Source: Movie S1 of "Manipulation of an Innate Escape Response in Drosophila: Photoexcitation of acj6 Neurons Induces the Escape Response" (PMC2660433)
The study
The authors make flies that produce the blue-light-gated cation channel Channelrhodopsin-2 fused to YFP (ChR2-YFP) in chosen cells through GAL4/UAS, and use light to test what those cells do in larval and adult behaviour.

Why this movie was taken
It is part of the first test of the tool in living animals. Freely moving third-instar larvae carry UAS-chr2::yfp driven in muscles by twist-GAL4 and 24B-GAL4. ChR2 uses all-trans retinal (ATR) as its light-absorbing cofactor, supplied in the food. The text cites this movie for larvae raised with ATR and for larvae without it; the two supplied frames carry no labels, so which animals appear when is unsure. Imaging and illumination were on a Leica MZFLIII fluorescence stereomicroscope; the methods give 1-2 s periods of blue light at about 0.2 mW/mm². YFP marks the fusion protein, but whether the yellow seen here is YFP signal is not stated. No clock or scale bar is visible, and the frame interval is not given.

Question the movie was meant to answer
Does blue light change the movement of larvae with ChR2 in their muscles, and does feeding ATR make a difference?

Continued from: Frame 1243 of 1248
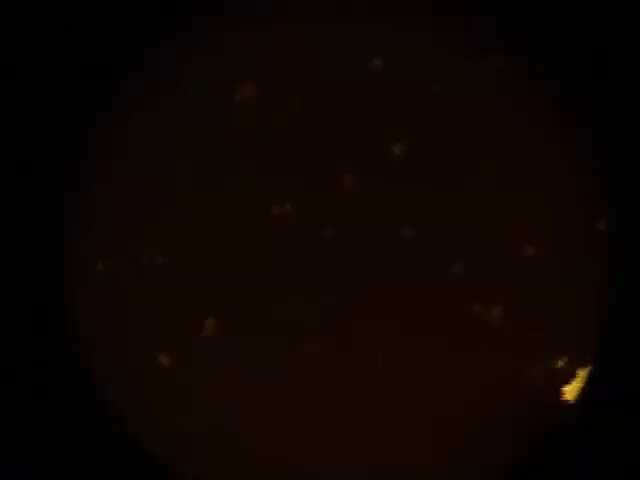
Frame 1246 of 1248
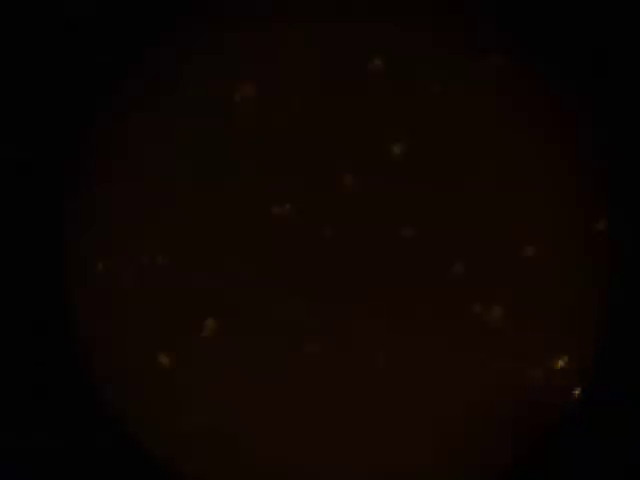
The retinal-fed larva carries almost all of its remaining tail out of the lit field within about three frames, so its muscles are still producing forward crawling in the dark. This quick movement continues the step in the last note. Rear longitudinal muscles may be shortening as a stride opens, or segments farther forward may be towing the tail; with so little in view, the two look the same. The bright point left at the edge lies where the tail had been, so it could be the last of the tail or a substrate speck uncovered as the animal left, and I draw nothing about muscle state from it.

The background remains dark, so ChR2 is not tested here. The recording closes with recovery still intact after the second apparent pulse. The answer it supports is unchanged: blue light probably arrests and contracts larvae only when their muscle ChR2 has enough retinal, based on one animal per condition, each with its diet named on a title card.

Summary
A larva crawls when its nerve cord excites segmental body-wall muscles in sequence, sending contraction waves from tail to head. ChR2 in the muscles bypasses that sequence: with retinal bound, blue light should depolarise many fibres at once. No clock is shown, so times are frame numbers.

An opening card (up to about 127) names the first larva as twi-GAL4, 24B-GAL4; 2xUAS-ChR2 without supplementary retinal. It crawled and turned through two apparent blue pulses, from about 302 to 355 and about 404 to 485. Its tail stepped forward during both, with steps starting every 42-47 frames whether lit or dark. It neither locked nor visibly shortened, though its head was out of view for most of the second. A card (637-763) then introduced the same genotype with supplementary retinal.

That larva crawled normally in the dark field (769-868). In the first apparent pulse, from about 871 to 927, its head drew in, its tail stopped, both flanks became scalloped, and it lost about 15% of its stretched length. It began re-extending within a few frames of the field darkening. A second pulse, about 997 to 1051, stopped it again with little further shortening. Tail steps resumed from about 1069, and the larva crawled out of view by 1246.

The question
The movie answers with a consistent direction. Blue light stops and contracts the larva with muscle ChR2 when ATR has been fed: the tail did not advance in either pulse and moved again after each. The unfed larva kept its stride rhythm through its pulses, which argues against light alone or native light avoidance causing the arrest. Length is the weaker evidence, because the contracted body was hardly shorter than in the shortest phase of a dark stride; the hold, longer than a stride cycle, is what differs. In other work, larvae with ChR2 in motor neurons likewise contracted under blue light only when fed ATR [PMC4971487].

Some links are inferred: pulses from background brightening (the paper's Movie S2, captioned as illumination, shows the same change with a full-body contraction) and equal light dose. There is one larva per condition, and muscle voltage was not measured.

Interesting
1. The retinal-fed larva glowed yet crawled normally before its pulse (769-868). The steady excitation may be at too long a wavelength to open ChR2; orange light did not contract larvae with ChR2 in motor neurons [PMC4971487]. I am confident that it did not lock the muscles, but its spectrum is unknown. Measure spectrum and irradiance, then record muscle current under each light.

2. The muscle-ChR2 larva shortened by only about 15% although it stopped completely (871-927), whereas the motor-neuron larva in Movie S2 shortened by roughly a quarter and stayed short after its light ended. Direct ChR2 current may depolarise these large fibres only partly, or longitudinal and circumferential muscles may work against each other around nearly incompressible fluid. Light dose may also differ between the movies, and the mechanism is a guess. Record muscle voltage under matched light, and drive ChR2 in separate muscle groups while measuring length and pressure.

3. After both pulses, the front smoothed and extended first while the inner flank of the bent rear stayed wrinkled (931-958 and 1054-1069). Anterior motor circuits may restart first, or anterior muscles may carry less ChR2 current, but the bend itself may hold the wrinkles. Confidence is low: this is one larva. Repeat with calcium imaging in muscles and motor neurons, and map ChR2-YFP by segment.

